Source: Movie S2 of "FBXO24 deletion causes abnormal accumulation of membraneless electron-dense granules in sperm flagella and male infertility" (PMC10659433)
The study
The authors delete most of the Fbxo24 coding region in mice with CRISPR/Cas9 and examine male fertility, sperm form and sperm movement, and look for proteins that FBXO24 acts on.

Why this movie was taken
It is one of a pair, heterozygous and knockout, accompanying computer-assisted sperm analysis (CEROS II system). Mature sperm from the cauda epididymis were recorded after 120 min of incubation in TYH, a capacitating medium. It is a single-panel view with bright sperm on a dark background. No fluorescent marker is mentioned for this recording. No clock or scale bar is visible in the frames supplied, and the frame interval is not stated; about half of the 164 frames are repeats.

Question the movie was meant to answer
How do sperm of this genotype move after 120 min in capacitating medium?

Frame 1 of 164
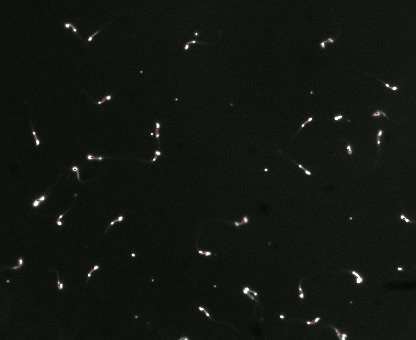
These are mature mouse sperm from the cauda epididymis, scattering light against a dark field. Each cell has a compact head, a midpiece whose mitochondrial sheath surrounds the axoneme and outer dense fibres, and a long, thin principal piece. In normal sperm, dynein motors slide axonemal microtubules to make travelling bends. Capacitation in TYH, through bicarbonate, calcium and cholesterol loss, shifts many cells toward hyperactivated, high-amplitude, asymmetric beating. After 120 min in this medium, the recording asks whether the sperm can swim that way. They probably come from the heterozygous control, which keeps one copy of Fbxo24: the control is listed first of the pair, and the companion recording shows almost every sperm motionless, in line with the reduced motility of other Fbxo24 knockout mice (PMC10932545).

About thirty sperm point in all directions, and most lie well separated. Most show a bright head, a short bright segment ending in a second bright spot, and a faint tail beyond. That spot probably marks the midpiece–principal piece junction, perhaps with a retained cytoplasmic droplet, though a bend could also scatter strongly there. Several cells are sharply angled along this segment, and one unit near the lower edge shows two strands behind one broad head, either a hairpin fold or two midpieces. Angled shapes could be fixed kinks, osmotic bending or moments of a vigorous beat; one still cannot separate these, or tell live swimmers from immotile cells. The tracking marks are software detections, not evidence of movement.

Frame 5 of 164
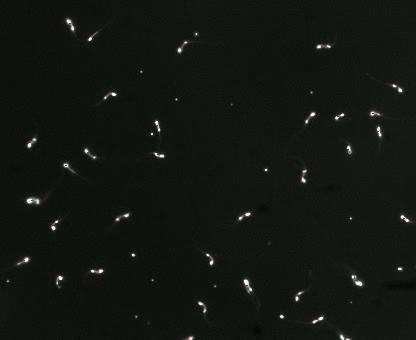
Most of these sperm are alive and actively bending, so axonemal dynein is working and supplied with ATP in most cells. Heads swing through large angles and midpieces change or reverse curvature between successive frames, while nearby debris stays put, which rules out fluid drift.

The unit near the lower edge is probably two sperm joined at the head rather than a folded cell: its two strands close together and, partway through, two faint tails diverge behind them. The large, bright unit near the left edge also parts briefly into two strands. Mouse sperm tethered in duos and trios have been described elsewhere (PMC4354980).

Most swimmers advance by about a third to half of a head-plus-midpiece length over these few frames, and some mainly swivel. The unknown frame interval prevents calling this fast or slow. A straight sperm near the upper left, a looped one right of centre and one at the right edge barely change and are probably immotile or stuck.

The second bright spot stays at a similar distance from the head as many midpieces bend, favouring a real structure, probably the midpiece–principal piece junction or a droplet there.

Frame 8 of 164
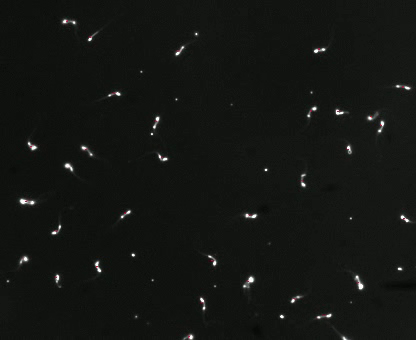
These sperm keep generating large bends near the head, and the head swings widely sideways as the cell creeps forward by about a quarter of a head-plus-midpiece length. In one cell at the lower left, the head crosses from one side of its tail to the other and back, while its midpiece passes through nearly straight to oppositely curved. Dyneins on opposing sides of the axoneme alternating in activity would do this, but mouse sperm also roll about their long axis in step with the beat (PMC4354980), and rolling could flip a one-sided bend. Near the left edge, another sperm straightens and then folds sharply.

The large, bright unit below it advances by a little over a third of a length and again shows two end spots behind one broad head, which supports two midpieces.

Wide head swings fit hyperactivation, but also poor bend transmission into the principal piece. Because posture can change greatly between successive frames, beat frequency cannot be judged safely.

The straight sperm at the upper left and the right-edge cell remain still, and the looped cell right of centre keeps its tight loop throughout, perhaps a structural kink or osmotic folding.

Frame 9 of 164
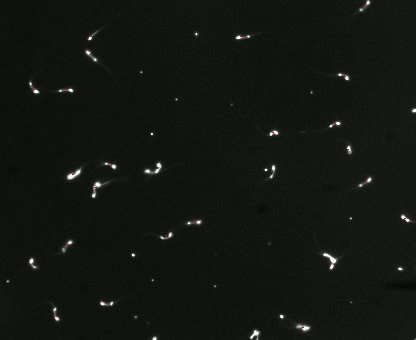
No biological change explains this frame: playback jumps, most likely because a short clip starts again. Every bending cell shifts at once, by more than any moved through the eight earlier frames together, while debris and the motionless sperm stay exactly in place. Flow would have moved the debris, and swimming at the rate just seen could not cover this distance in one step. The jump therefore says nothing about dispersal, and these positions may be earlier rather than later than those before it.

The cells themselves look alike on both sides of the cut. Most are bent at the midpiece, and a large, broad-headed unit again lies toward the left. The straight sperm at the upper left, the looped cell and the right-edge cell keep their positions and shapes, consistent with immotile or stuck cells and a fixed loop.

New close contacts appear: an apparent pair left of centre and a branched group at the lower right. They could be adhering sperm or simply cells crossing at different depths.

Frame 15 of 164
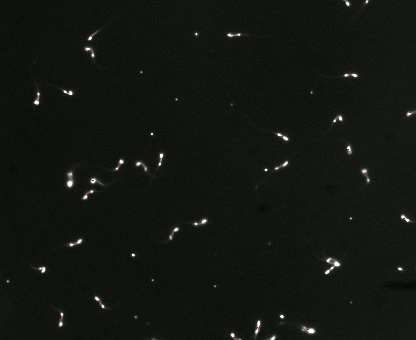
Most motile sperm turn repeated midpiece bends into steady forward progress. Individuals can be followed again, and over these frames many advance head-first by roughly half to two-thirds of a head-plus-midpiece length. In one cell near the lower left, the midpiece arches one way, passes through straight, arches the other way with similar depth, and recovers while the cell gains over half a length. Deep bending on both sides does not clearly show the asymmetric beat of hyperactivation, but rolling could hide it.

The crossing cells left of centre come apart, so they were not bound. The lower-right group opens into three arms around one bright point. Two arms trail their tails the same way and close into a loop, while the third carries its tail to the opposite side. A head-joined pair with a single sperm lying across it would give this arrangement.

A sperm with a rounded, ring-like bright end, uncovered beside a departing neighbour, hardly advances, but its tail changes curvature, so it is alive. The ring's dark centre coincides with the software mark. The looped, upper-left straight and right-edge sperm remain unchanged.

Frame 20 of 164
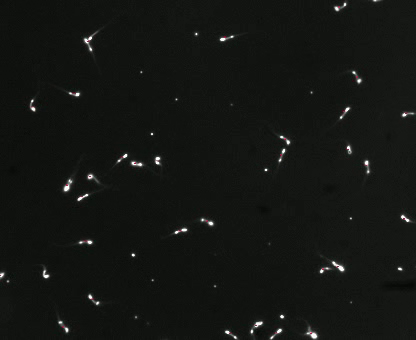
Most of these sperm sustain two-sided bending and keep moving head-first. In one near the lower left, the midpiece goes straight, arches one way, then the other, and repeats that order while gaining almost two-thirds of a head-plus-midpiece length. The sperm just below the round-ended cell swings its head to either side but gains only about a third. The repetition suggests regular dynein-driven bending, though rolling and sparse sampling could mimic its pattern and rate. Left of centre, another cell folds into a tight hook with little travel, perhaps a slow deep bend; it could be hyperactivation or poor recovery from bending.

The lower-right group resolves into a single sperm and a broad-headed unit with two parallel strands, whose heads move apart. The single cell was therefore probably crossing, while the two strands stay together as a joined pair would. The round-ended sperm creeps rounded end first while its tail flexes, so a working tail drives it.

At the upper left, a swimmer advances until its head touches the motionless straight sperm. The looped and right-edge cells remain unchanged.

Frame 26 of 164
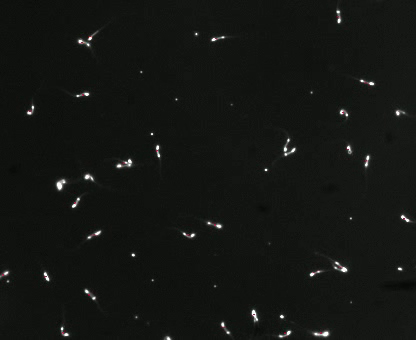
Chance meetings barely alter these sperm. Left of centre, two swimmers meet nearly head-on, overlap and slide past one another while still flexing. At the upper left, the sperm that touched the motionless cell keeps flexing beside it. At the lower right, the single sperm pulls away head-first, and the unit it leaves shows two strands, each with its own end spot. Most surfaces are therefore probably not sticky, while this pair stays joined near the heads.

The tightly hooked sperm left of centre springs nearly straight within a few frames, bends again and reopens, advancing by over half a head-plus-midpiece length. Its hook was therefore a reversible beat posture.

The unusually large, bright unit near the left edge starts as an almost straight rod, parts into two strands and then folds. Two midpieces bending to the same side could produce this fold, so it need not be the sustained one-sided bend of a hyperactivated cell.

The “ring” of the creeping sperm disappears when its software mark does, so it is not a structure. The looped, upper-left straight and right-edge sperm remain unchanged.

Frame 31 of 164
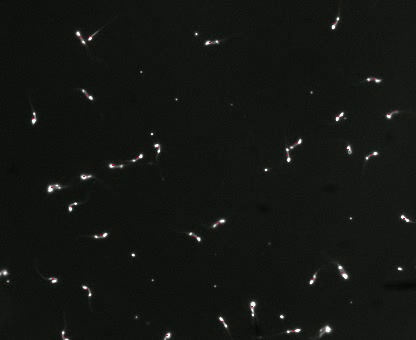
These sperm keep swimming past one another unhindered. Left of centre, the two head-on swimmers finish sliding apart and now trail their tails toward each other. Right of centre, another overlapping pair slides along itself until the heads face away from each other, although the midpieces still touch. At top centre, a sperm swings its head roughly a right angle to its earlier line and back, yet advances less than half a head-plus-midpiece length. That is near the typical gain here, so wide head swings accompany progress rather than replace it.

The large, bright unit near the left edge straightens almost at once after its fold. As it bends again, two bright spots appear behind one broad head region, as expected of two sperm joined at their heads. The lower-right unit shows the same two strands, opening into a narrow loop and closing. Overlap or an abnormal single cell could look similar.

The upper-left straight sperm stays still while its neighbour moves its head past it. The looped and right-edge cells also remain unchanged.

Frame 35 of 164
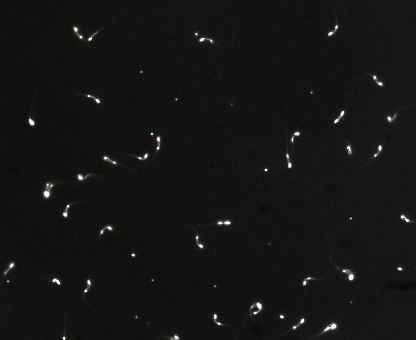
Some of these sperm probably swim as joined pairs while the single cells keep flexing as before. The large, bright unit near the left edge creeps forward and turns, and by the end two bright spots diverge behind one broad head region. They blur together once, then separate again. Two midpieces sharing one head attachment fit this better than chance overlap, although a malformed double-tailed cell remains possible. At the lower centre, a similarly bright unit folds and opens into a ring from which two faint tails emerge and cross. Two midpieces bowing apart explain this better than one tightly curled flagellum. So passing cells slip by, but a few heads probably adhere.

The creeping sperm keeps a compact head end, while its visible tail carries opposite curves along its length. At least in this cell, bending therefore extends beyond the stretch nearest the head, yet it advances little. The looped, upper-left straight and right-edge cells remain unchanged.

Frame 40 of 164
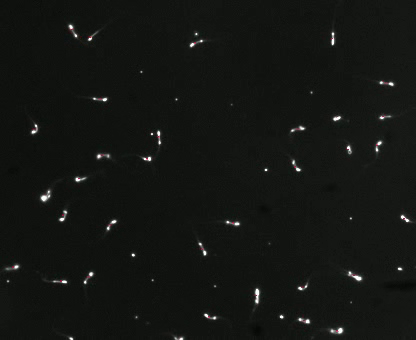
At least three units in this field now behave like sperm joined at the head, each probably swimming with two working flagella. At the lower centre, the ring closes, briefly forks into two bright spots, then becomes a thick rod about one head-plus-midpiece long. A single curled flagellum should unroll into something longer, so two midpieces bowing apart and closing together fit better. The left-edge unit repeats its opening and closing, and a bright unit at the lower right opens into a loop, forks with a faint tail behind each arm, and narrows. Bends out of step between joined flagella would produce this cycle, although malformed double-tailed cells are not excluded.

The lower-centre unit still advances about three-quarters of a head-plus-midpiece length, so joining does not stop propulsion. Single sperm keep bending with similar or smaller steps; one at the lower left springs from a tight hook to straight as it advances. The looped, upper-left straight and right-edge cells remain unchanged.

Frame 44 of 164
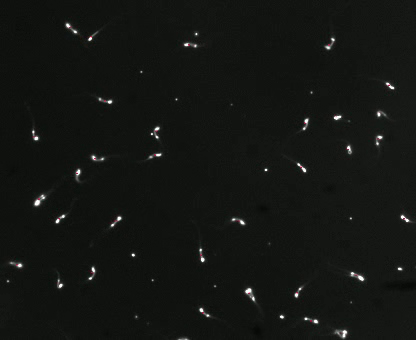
Single sperm are changing heading as well as bending, so some of their propulsive effort goes into turning. The straight cell at the lower left that had just sprung open folds again within one frame. It then keeps its head bent to one side while its trailing tail swings by roughly a right angle, with almost no advance. A held one-sided bend would steer a sperm this way and fits hyperactivation, although sparse sampling could hide intervening beats. Left of centre, by contrast, one sperm flexes both ways and advances about half a head-plus-midpiece length, crossing its neighbour's tail unhindered.

The lower-centre unit opens from a rod into an irregular ring, then closes to a wedge, and two faint principal pieces can be followed behind its two midpieces as it opens. The lower-right unit forks with a tail behind each arm, while the left-edge unit stays narrow before forking again. Two complete flagella on one broad head region make folding of a single flagellum unlikely; joined sperm and double-tailed cells both remain possible. The looped, upper-left straight and right-edge sperm remain unchanged.

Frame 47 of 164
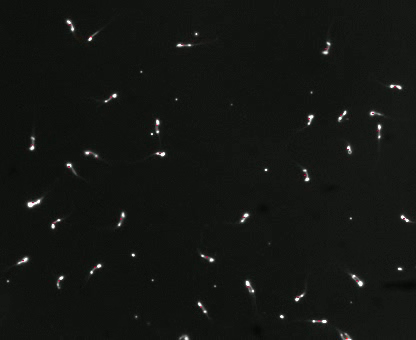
Four bright units now open and close as though each contains two midpieces. The left-edge unit shows this best. Its two strands leave one broad head region, each ending in its own spot; they close into a rod as it creeps forward. Two separate midpiece–principal piece junctions would explain this well. The lower-centre unit parts, hooks to one side and narrows to two close strands, and two faint tails loop behind it as it opens. Units at the lower right and bottom edge also show paired strands. Two flagella per unit are now likely. Head-joined sperm remain my favoured guess, but double-tailed malformed cells are still possible.

Single sperm turn and travel together. One at the lower left nearly reverses the direction its head faces between two frames, probably by a sharp fold near the head. The round-headed sperm advances about 0.6 of a head-plus-midpiece length, somewhat more than the typical neighbour. The looped, upper-left straight and right-edge sperm remain unchanged.

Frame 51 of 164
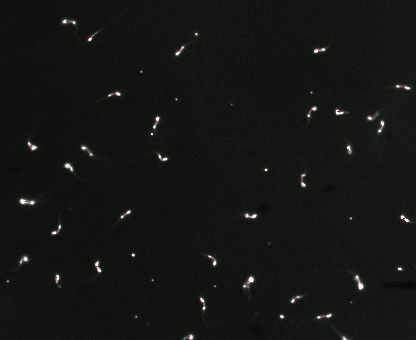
These sperm keep their bending going, and it sweeps the head widely from side to side. Near the lower left, one head crosses its tail line and returns through roughly a right angle, while the cell gains about half a head-plus-midpiece length. The upper-right swimmer also swings back and forth between successive frames, so sparse sampling may hide several beats. These two-sided sweeps fit strong midpiece bending but do not reveal the one-sided bias of hyperactivation.

The round-headed sperm now hooks sharply just behind its head and barely advances, so its brisker progress was not sustained. Its missing junction spot could mean the midpiece is folded against the head.

The left-edge unit hooks, briefly shows two end spots and recloses while creeping forward; the lower-centre unit again splits behind one broad head with a faint tail behind each strand. Paired flagella remain likely. The bottom-edge unit is leaving the view, so its single visible tail cannot count against pairing. The looped, upper-left straight and right-edge sperm remain unchanged.

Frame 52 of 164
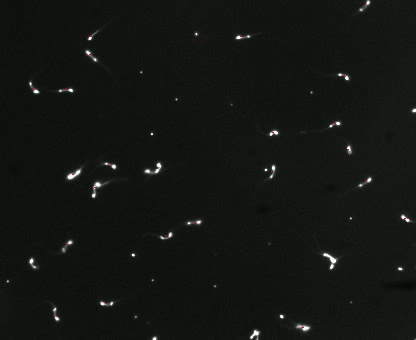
The sperm are back exactly where they stood in frame 9: the clip has started again, and no cell has swum to a new place. The pair left of centre, the branched group at the lower right and the broad-headed unit toward the left have the same positions and postures as before. The earlier jump at frame 9 was therefore the same restart.

This fixes the order of events. The frames just before a restart show the end of the recorded stretch, and this frame shows its beginning, so the true travel is the distance from here forward to those last positions. Between frames 9 and 51 most motile cells moved about two to four head-plus-midpiece lengths, a real displacement that swivelling in place would not give. Only the looped, upper-left straight and right-edge sperm kept their places, so roughly nine in ten cells can relocate.

The broad-headed left unit is the same one in both stretches, since these are the same images. Its presence here adds no evidence that the abnormal form persists.

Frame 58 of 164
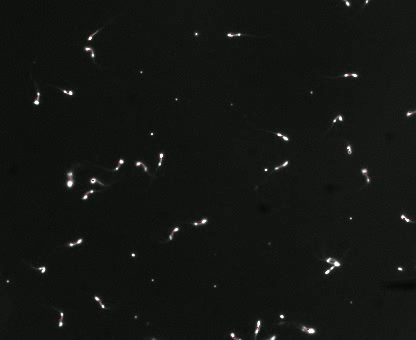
These are the same seconds of swimming as frames 9–15 shown again, so they refine earlier readings but add no independent cells or events. At the lower right, the branched group opens into a three-armed star around one bright point, then closes two arms into a loop. The two looping arms share one broad head region and trail tails to the same side. The third arm carries its tail the other way. This is probably one head-joined pair with a single sperm lying across it, rather than three heads adhering.

The left-of-centre contacts come apart. One V-shaped pair splits into two swimmers, each displaced by about half to four-fifths of a head-plus-midpiece length, and another cell leaves the round-ended sperm. That cell creeps rounded end first with no clear second spot, perhaps because its midpiece is folded against the head.

The broad-headed left unit forks, hooks and pivots while gaining about 0.4 of a length. A single sperm near the lower left arches to both sides and gains over half a length. The looped, upper-left straight and right-edge sperm remain unchanged.

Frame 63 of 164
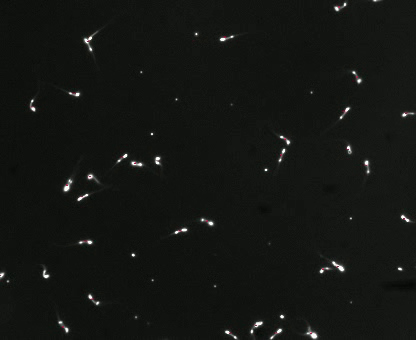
The replay continues through the moments of frames 15–20, so the matching cycles here are the same beats, not further ones. Within it, regular dynein-driven bending continues in the single sperm. Near the lower left, one midpiece goes straight, arches, then arches the other way, and repeats that order, gaining almost two-thirds of a head-plus-midpiece length. The cell just below the round-ended sperm alternates its tilt and gains about a third. Such two-sided cycles show no one-sided hyperactivated bias in these two cells, though rolling or unsampled beats could hide one. A third sperm, left of centre, folds into a hook and gains little.

The lower-right group resolves into a single sperm and a broad-headed unit with two strands, their heads facing apart, so the single cell was crossing the pair. The broad-headed left unit again shows two strands as it creeps forward, consistent with paired midpieces.

A swimmer advances until its head touches the motionless upper-left sperm; whether it sticks cannot be told from this contact alone. The looped and right-edge cells remain unchanged.

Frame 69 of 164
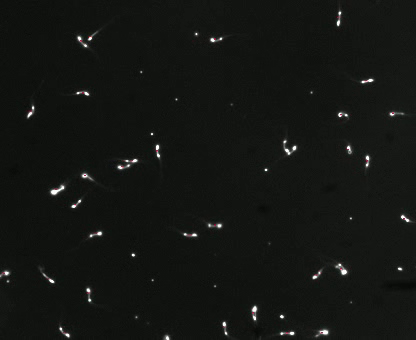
Head contact does not trap these sperm. In this second showing of the stretch after frame 20, the swimmer that touched the motionless upper-left cell carries its head past it, so it did not stick. Left of centre, two cells meet head-on, overlap and slide by, ending side by side and facing opposite ways. Right of centre, another meeting pair has partly passed. The smaller lower-right sperm pulls away head-first from the two-stranded unit, further supporting crossing there.

Just right of the left-of-centre pair, a tightly folded sperm springs open and advances a little over half a head-plus-midpiece length. Its faint visible tail repeatedly lies almost straight while the midpiece region flexes. In this cell, bends may pass weakly into the principal piece, though dim scattering and sparse sampling could hide them.

The broad-headed left unit forks, hooks and recloses while advancing about 0.7 of a length, somewhat more than the typical single sperm, so its two flagella can still push together. The looped, upper-left straight and right-edge sperm remain unchanged.

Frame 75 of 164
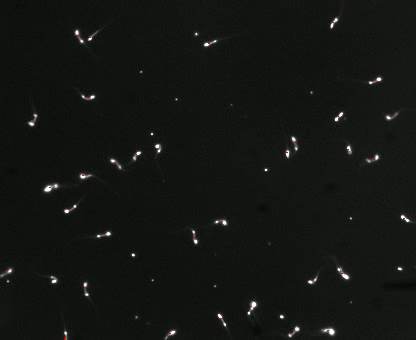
Two-sided bending continues in these sperm, and contacts still fail to hold the single cells. Left of centre, the two side-by-side swimmers pull apart with their heads facing away. Right of centre, the V-shaped pair slides past and ends almost antiparallel, so its apparent joining was probably crossing.

Bending and travel vary from cell to cell. Above the left-of-centre pair, a sperm curls its head into a hook with almost no advance. Another, near the broad-headed left unit, goes from straight to a hook and straight again, gaining about half a head-plus-midpiece length. Near the right, a ring-shaped cell opens into a short rod, so its loop is a live posture or a view along a bend. The looped cell below it stays fixed.

The lower-right unit opens into a narrow loop with two strands and closes into what looks like one midpiece, so a closed pair can pass for a single cell. The left unit forks briefly, and the lower-centre unit shows two faint tails behind it. The upper-left straight and right-edge sperm remain unchanged.

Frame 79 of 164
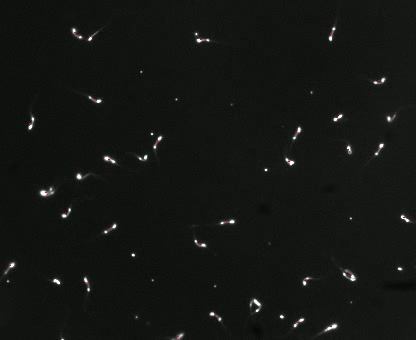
Three broad-headed units probably carry two midpieces each, and these bend together or apart while single sperm keep their usual beat. In the left unit, two end spots sit side by side behind the head. They stay together as the whole unit swings through roughly a right angle, which a momentary fold or a passing cell would hardly do. The lower-centre unit opens from a rod into a ring with two faint tails crossing beyond it. The lower-right one goes from a rod through a hook to a closed loop with two clear strands. Two tails on one unit rule out a single curled flagellum there; whether these are head-joined sperm or malformed double-tailed cells remains unresolved. These are again the moments of frames 31–36, so they are not new openings.

Among single cells, one below the left unit swings its head sharply upward, arches and straightens, gaining about half a head-plus-midpiece length. The antiparallel pair right of centre separates, confirming that they were crossing. The looped, upper-left straight and right-edge sperm remain unchanged.

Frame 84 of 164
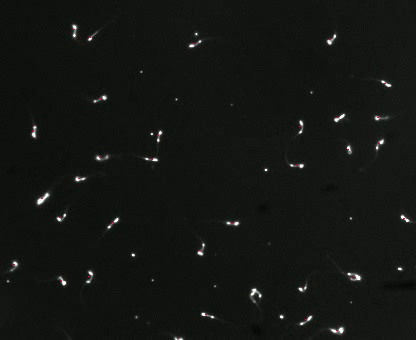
The sperm keep bending two ways, and some apparent progress is just a folded midpiece opening. Near the right side, a sharply hooked sperm straightens and its centre moves forward by about two-thirds of a head-plus-midpiece length; it keeps moving after it has opened, so real thrust contributes. By contrast, one below the broad-headed left unit goes from hook to straight and back with a gain of about 0.4 of a length.

The creeping round-headed sperm shows a midpiece with an end spot: it hooks, then extends almost straight. Its rounded form was therefore probably a fold or end-on view, not a missing midpiece, and its axoneme can still open this region.

The left unit closes from a fork into a thick rod as it turns, while the lower-centre and lower-right units close from loops and reopen, the lower-right one with a tail behind each arm. This keeps paired flagella likely, without separating head-joined sperm from malformed cells; the cycle matches frames 36–41 because the clip is replaying. The looped, upper-left straight and right-edge sperm remain unchanged.

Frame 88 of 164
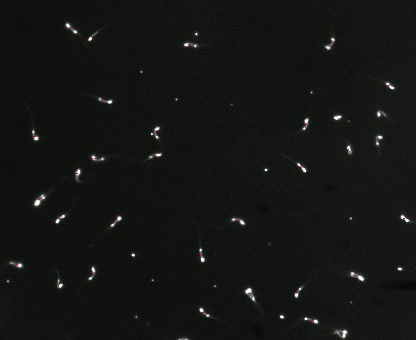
The sperm keep converting deep midpiece bends into turns and small advances, typically a third of a head-plus-midpiece length over these few frames. The round-headed cell carries its rounded end facing one way, then swings it through roughly a right angle while the midpiece curls behind it. This sudden steering supports my reading of a folded but working flagellum. In a cell near the lower left, the head stays hooked while the visible tail first arcs the opposite way, then swings through roughly a right angle. Bending reaches the principal piece here, so any weakness in transmission is not shared by every cell.

At lower centre, another sperm flexes to one side, then the other, then straightens and advances about a third of a length; such two-sided bending still shows no clear hyperactivated bias.

The broad-headed left unit splits from a rod into two end spots as the lower-centre and lower-right units close. Opposite phases suggest each unit cycles independently. Two tails are visible on the latter two, so paired flagella are likely, their origin unresolved. The stretch is that of frames 41–44 again. The looped, upper-left straight and right-edge sperm remain unchanged.

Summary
Capacitation should let bicarbonate and calcium signalling reshape the dynein-driven flagellar beat; here most sperm bend deeply and swim steadily head-first. The file replays one short clip of 45 distinct moments, restarting at frames 9, 52, 96 and 141, so later repeats are no independent support.

Frames 1–8 show the end of the clip, and frames 9–51 one full pass. Midpieces arch both ways (9–20), hooked cells spring open (20–26), and crossing sperm slide past one another (20–31). One swimmer touches the motionless upper-left cell by frame 20 and moves past it. Between frames 20 and 44 the typical swimmer moves about two head-plus-midpiece lengths, and about three over the whole clip. About three of thirty-odd sperm stay fixed. Broad-headed units with two strands fork and close throughout (clearest at 14 and 31–51) while advancing about as far as single cells.

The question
Largely answered for this genotype, most likely the heterozygous control: it is listed first of the pair, and the companion recording shows nearly all sperm motionless. After 120 min, roughly nine in ten sperm are motile, with deep, apparently two-sided midpiece bending, wide head swings, turning and clear net travel (frames 9–51; compare 20 with 44). Some folding and sharp turning (20–26, 44–47) could be hyperactivation, but bending averages out to neither side in the cells followed. Mouse sperm roll in step with the beat (PMC4354980), so an asymmetric beat could look two-sided.

Speed and beat frequency cannot be given without a frame interval or scale. In the companion recording only about two of some forty sperm change place, and other Fbxo24 knockout mice have reduced motility, with a disorganized mitochondrial sheath and abnormal flagellar bending (PMC10932545). The pair therefore points to FBXO24 being needed for motility, but there is one field of each, and motility itself helped me assign the genotype.

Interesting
1. About four broad-headed units carry two midpieces (31–51), and at least two show two principal pieces (3, 14, 35, 38, 41–42). They scatter about as much light as two overlapping sperm. Tethered duos and trios are known in mouse sperm (PMC4354980), and head-to-head agglutination in many mammals (PMC7463926). High confidence in two flagella, moderate in head-joined pairs over double-tailed cells. DNA and acrosome stains, then electron microscopy, would distinguish these.

2. A second bright spot persists behind most heads while midpieces bend, whereas many sperm in the companion recording show only one compact spot. It probably marks the midpiece–principal piece junction or a retained cytoplasmic droplet. Moderate confidence in a real structure, low in which. Phase contrast with an annulus marker such as SEPT4, in both genotypes, would test this and the shortened knockout midpiece reported elsewhere (PMC10932545).

3. The looped sperm keeps its bend throughout while neighbours flex (1, 20, 44). The bend may be structural or osmotic, with the cell dead or stuck. High confidence that it is fixed, low in cause. Viability dye, osmolarity changes and gentle demembranation would separate these.

